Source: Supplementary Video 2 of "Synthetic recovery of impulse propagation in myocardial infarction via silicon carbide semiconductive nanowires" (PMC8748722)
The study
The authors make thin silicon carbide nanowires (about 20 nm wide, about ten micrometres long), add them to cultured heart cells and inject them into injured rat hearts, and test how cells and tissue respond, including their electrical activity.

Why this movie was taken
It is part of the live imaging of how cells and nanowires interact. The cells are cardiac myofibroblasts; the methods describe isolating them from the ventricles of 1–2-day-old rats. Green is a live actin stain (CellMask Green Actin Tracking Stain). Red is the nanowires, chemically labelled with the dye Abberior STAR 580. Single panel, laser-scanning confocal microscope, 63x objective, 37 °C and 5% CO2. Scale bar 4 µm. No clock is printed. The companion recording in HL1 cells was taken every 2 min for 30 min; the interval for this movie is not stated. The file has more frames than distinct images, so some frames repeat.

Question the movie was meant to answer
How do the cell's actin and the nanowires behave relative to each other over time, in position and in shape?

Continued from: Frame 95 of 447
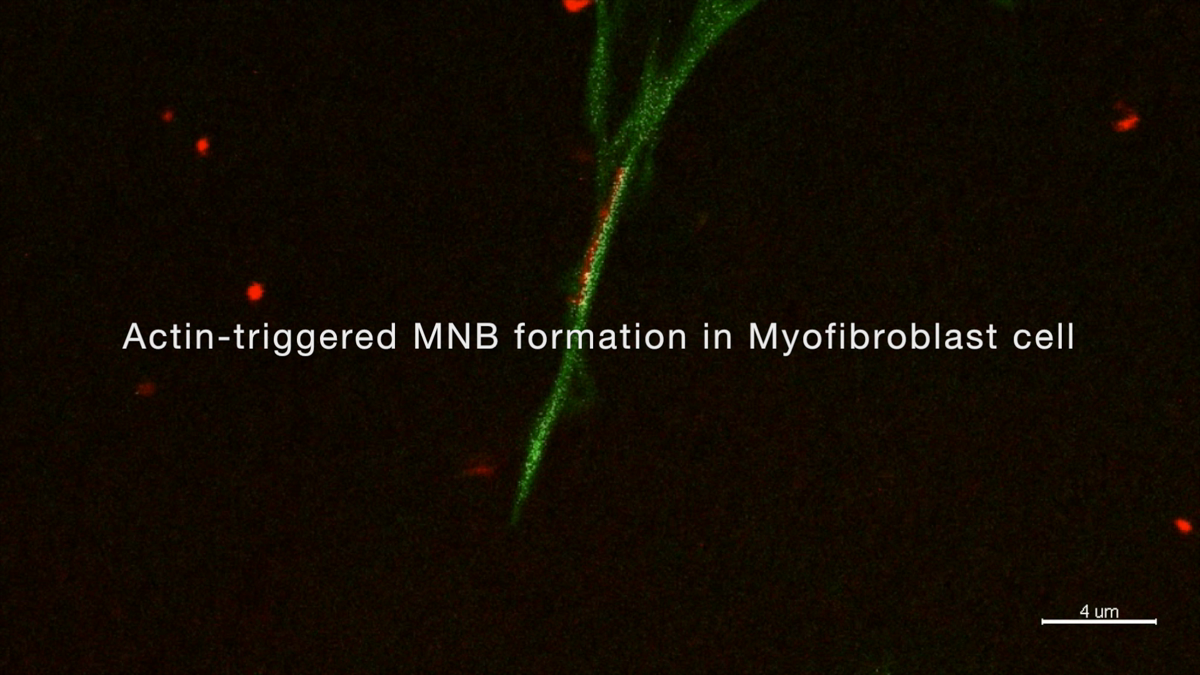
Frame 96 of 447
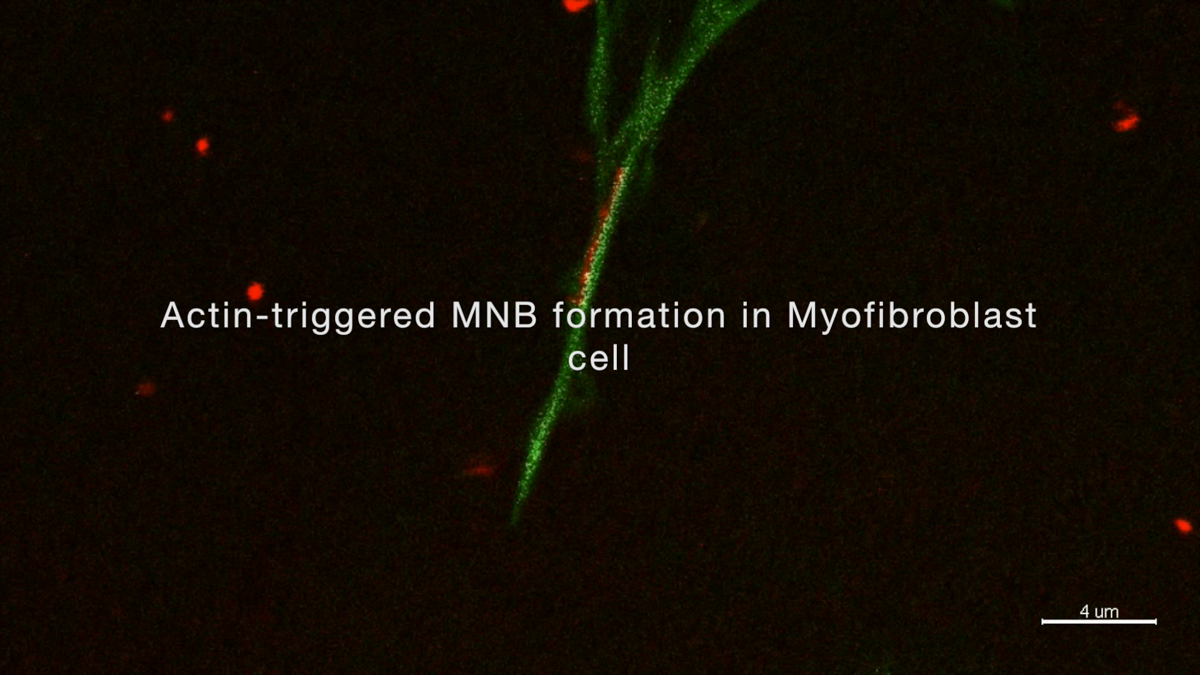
The myofibroblast's process and its nanowire show no change. The actin strand, its side web, the wire on its flank and the loose piece near the tip all match the previous image, and only the title has been reset onto two lines. The same scan is still on screen, so this step adds no cell time and no evidence about actin turnover, myosin pulling or capture of the loose piece.

The held scan does give a baseline for judging bending: apart from the short spur at its far end, the wire is close to straight and follows the strand's own gentle course. Cell-driven bending would have to appear in later scans as a clear departure from this shape, ideally with the neighbouring actin deforming at the same time.

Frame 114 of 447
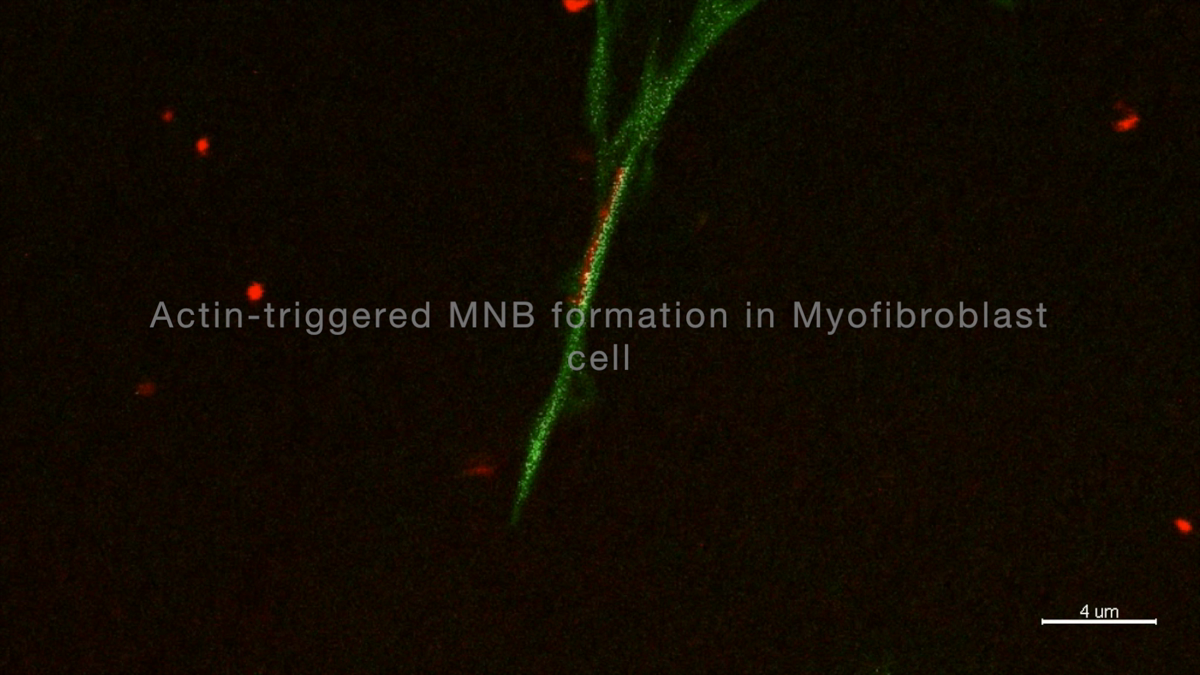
The myofibroblast's process and its nanowire show no change. The actin strand, its side web, the held wire and every loose piece match the previous image while the title fades, so this is still the same scan. It adds no cell time and leaves actin turnover, myosin pulling and wire bending untested.

The held scan does set up one comparison. The loose piece near the tip lies roughly across the process, with about 1 µm between its near end and the actin strand, whereas the held wire runs parallel to it. If the cell, or simple adhesion along its surface, aligns wires with the process, a captured piece should close that gap and rotate toward the strand's axis. If it drifts away or stays crosswise, it is probably just a free or loosely tethered wire. Part of its crosswise shape may come from motion during scanning, so its orientation is provisional.

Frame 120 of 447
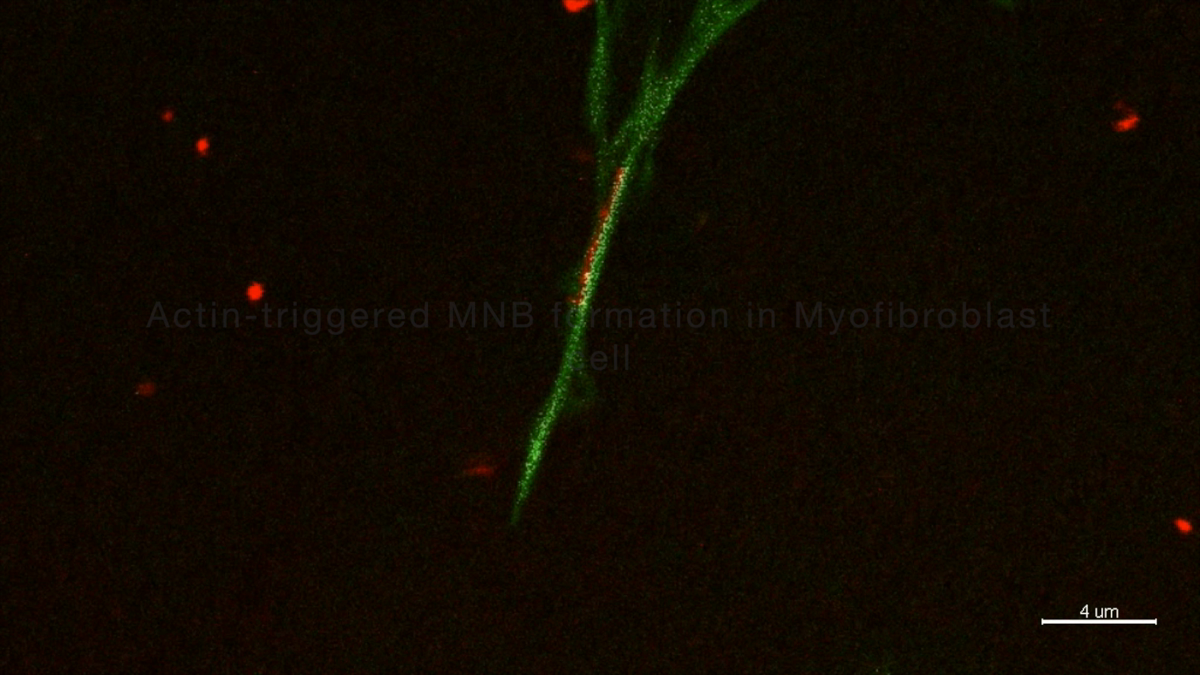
The myofibroblast's process and its nanowire show no change. The actin strand, its side web, the held wire and the loose piece near the tip all match the previous image, so the same scan is still on screen and capture, pulling and bending remain untested.

With the title almost gone, the actin strand can be followed without a break past the wire's far end. It is nearly straight where the wire lies, but changes direction slightly beside the thin web, roughly 3 µm farther out. A strand under tension should run straight between its attachments, so that bend may mark an adhesion to the substrate at the web, or a slack stretch. The straightness beside the wire could mean that the wire stiffens that segment, or simply that this stretch is taut. If the strand later bends there, whether the wire bends with it would help test how closely the two are coupled.

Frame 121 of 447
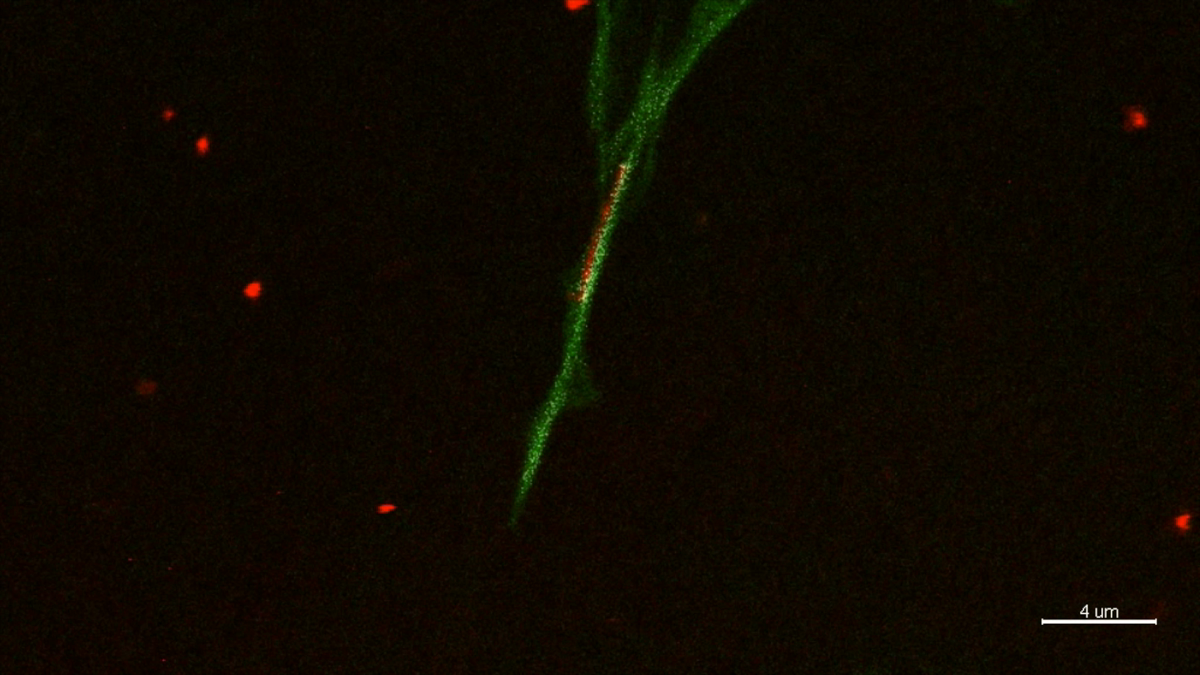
The myofibroblast keeps its wire aligned with the actin strand through a fourth real step, but the wire is creeping along it toward the cell body. Once drift is removed, both wire ends and the spur lie nearly 0.3 µm farther inward than in the first scan, although this step alone is under 0.2 µm. The process tip shows no matching retraction. The gap between the spur and the actin bulge has narrowed from about 0.7 µm at the start to 0.3–0.4 µm, so the wire is moving relative to at least that patch of cortex. Coupling to inward-moving actin or membrane would explain this.

The cell end of the process is also changing: the outer feeding bundle has swung inward by about 0.5 µm since the first scan, probably from contraction or loss of adhesion there. The web now looks more triangular and holds more actin signal, probably from slight membrane spreading, with focus as the alternative. The streaked piece near the tip has gone, and a compact one lies about 3.5 µm farther away; it may be the same piece drifting off or another wire entering focus. No contact was seen.

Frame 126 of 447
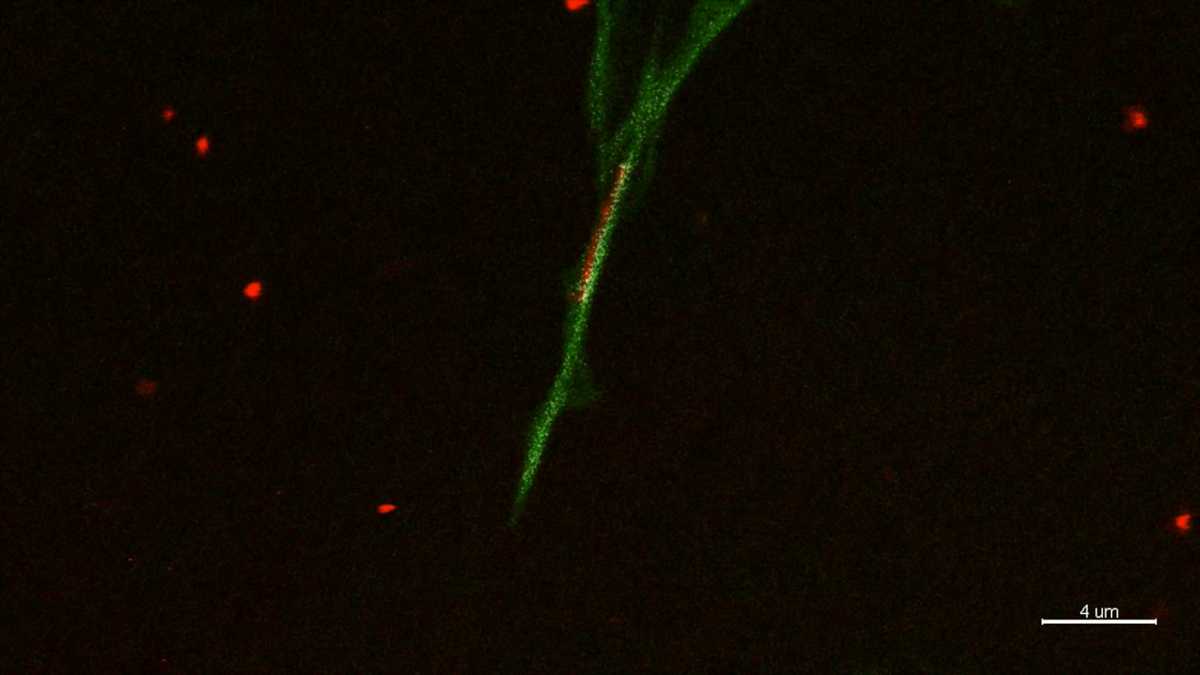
The myofibroblast's process and its nanowire show no change. The actin strand, its pointed web, the held wire with its spur, and every off-cell piece match the previous image, so the fourth new scan is simply being held on screen. No cell time has demonstrably passed, and actin turnover, myosin pulling and wire bending remain untested.

The held scan also places the wire's inner end almost exactly where the actin bundles converge. If contraction or actin flow keeps drawing the wire toward the cell body, that end should move farther inward in later scans; if the creep so far was only settling alongside the strand, it should stay there.

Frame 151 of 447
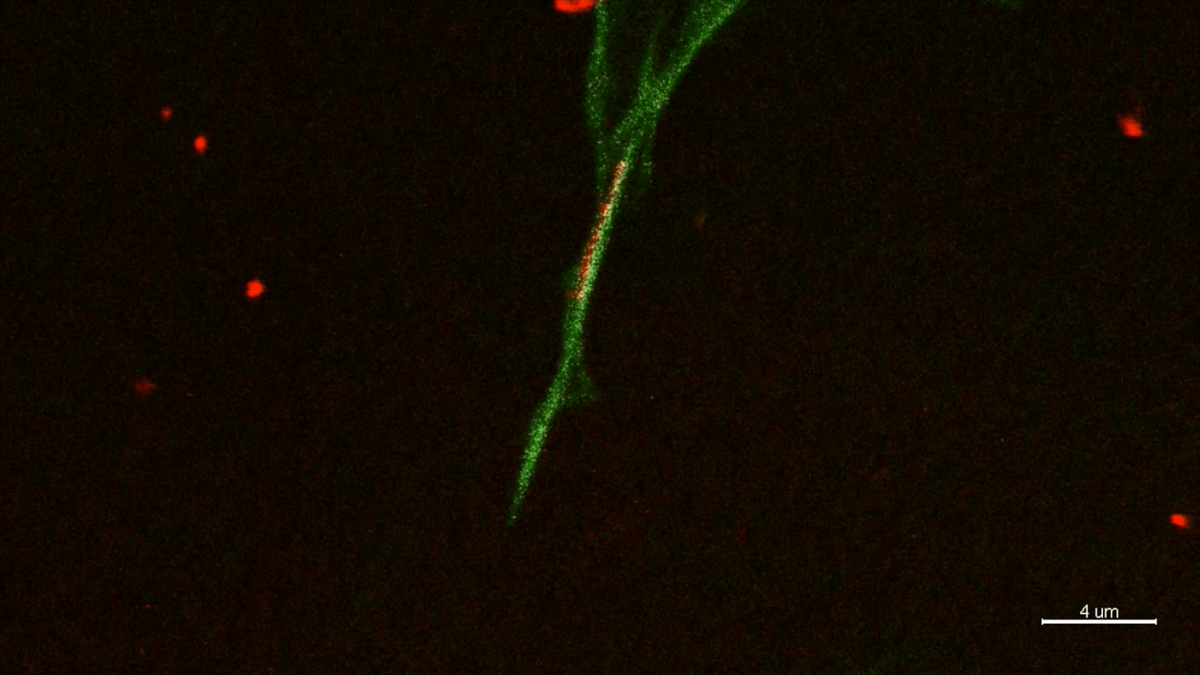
The myofibroblast's wire keeps its alignment through a fifth real step and remains inward of its starting place. Each end moves less than 0.1 µm in this step, but both now lie about 0.3 µm nearer the cell body than in the first scan after drift is removed. The process tip has not retracted, so the wire is being carried along the process and the whole process is not shortening.

The actin signal is now strongest along the wire itself, about 1.7 times that of the strand just inward of it, and this bright stretch begins and ends close to the wire's ends. Earlier it was concentrated near the outer end. Bare off-cell wires leak too little into the actin channel to explain it, so actin probably accumulates or is drawn together along the wire; a focus change could still contribute. The bulge stays in place while the spur remains close to it. Meanwhile the web carries more actin signal, the compact piece off the tip has left the focal plane, and another far from the cell has moved about 0.3 µm, so unattached wires remain mobile.

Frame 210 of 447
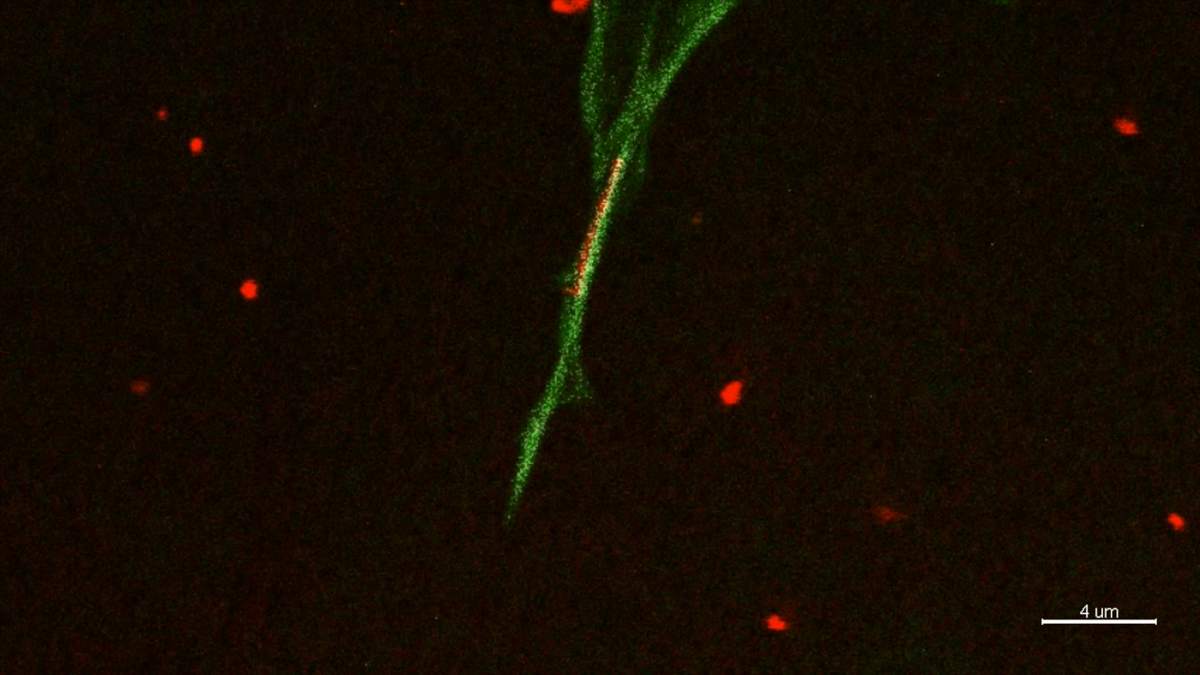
The myofibroblast moves its wire farther toward the cell body through two more real steps, while the small actin-stained bulge near the wire's far end changes. With stage drift of about 0.15 µm removed, both wire ends and the spur have gone about 0.2 µm inward in this interval and about 0.5 µm since the first scan, whereas the tip nearly holds. The bulge does not follow, so the spur now lies only about 0.3 µm beyond it. The actin-bright stretch along the wire does shift inward with it. Probably the actin closest to the wire travels with it, past more stationary cortex.

The bulge itself has a sharper, brighter point, as if the cortex there is forming a ruffle or fold; a slight focus change is the main alternative. The spur was present before the bulge sharpened, so this does not show actin bending the wire. Meanwhile, three labelled pieces have come into focus beyond the web, none nearer than about 5 µm to the strand, so wires or clumps still arrive from other focal planes without visible contact.

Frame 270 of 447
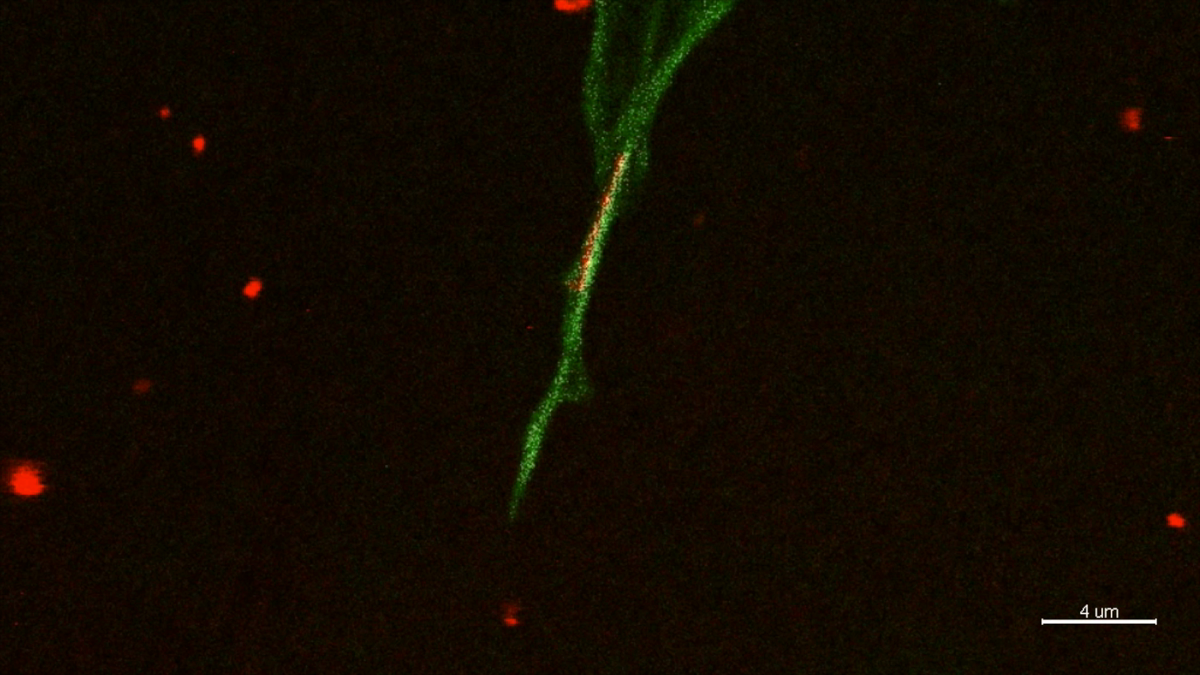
The myofibroblast continues to draw its wire inward through two more real steps, while the strand changes shape beyond it. The wire moves only 0.1–0.15 µm in this interval, but both ends now lie 0.6–0.7 µm nearer the cell body than at the start. The spur has almost reached the actin bulge, which has stayed put. Beside the web the strand is more bent, and between wire and web it is broader than in the first scan. With the tip in place and the wire moving inward, slackening, local accumulation of actin or a sideways pull at the web would fit; focus could contribute. The segment alongside the wire stays straight, as does the wire, consistent with local stiffening but also with simple tension there.

The bulge has lost its sharp point, so a fluctuating ruffle or focus shift fits better than a steadily forming fold; the spur persists. A loose clump appears between 1 and 2 µm from the web, then is gone by the next scan, with no visible contact.

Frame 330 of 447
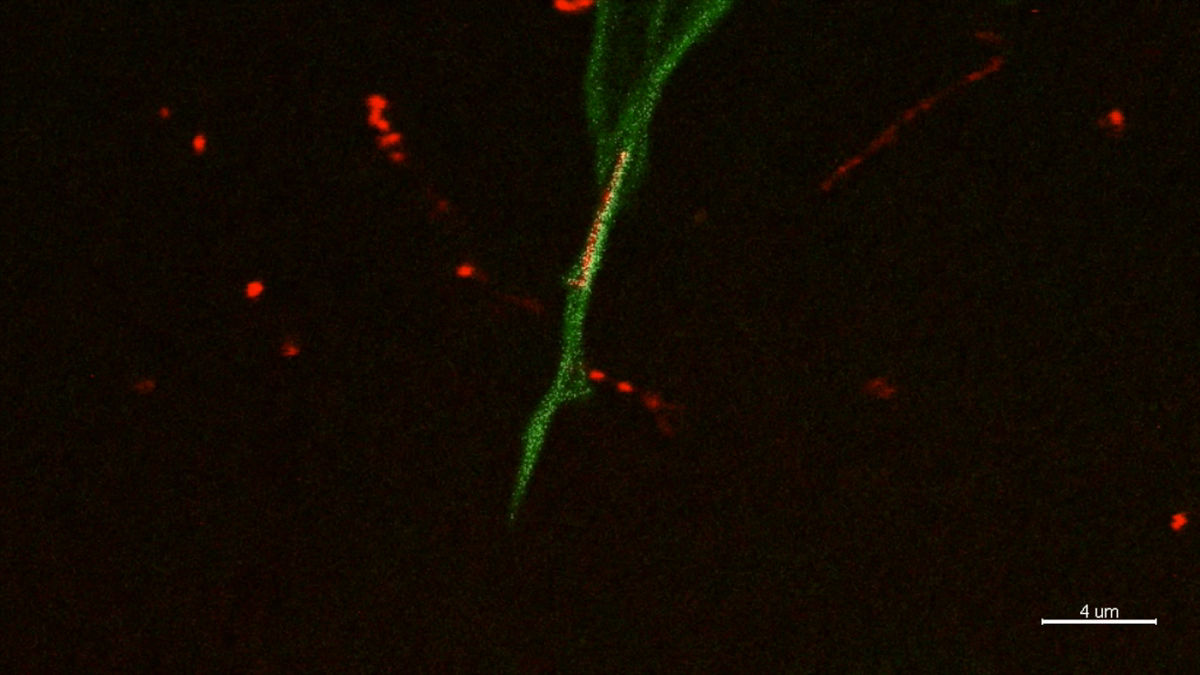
The myofibroblast keeps drawing its wire inward along the process through two more real steps, even as several other wires or clumps sweep into focus around it. The wire moves about 0.1 µm in this interval and about 0.7 µm since the first scan, with its length and shape unchanged and the process tip in place. The spur has now caught up with the actin bulge, so the two overlap and the actin point looks brighter beside it. Meanwhile the strand's bend at the web has sharpened and the web has gained actin signal, already before any labelled material reached it. Local remodelling or a sideways pull there would fit.

In the latest scan, a broken chain of labelled pieces runs toward the strand and continues on the other side from the web. It could be several wires, or one moving piece caught at successive scan lines. Its nearest bead lies within about 0.5 µm of the web, the closest approach there so far, but attachment would need it to stay. On the web's side, a separate wire about 7 µm long is gently curved without touching visible actin, so curvature alone is not evidence of cell-made bending.

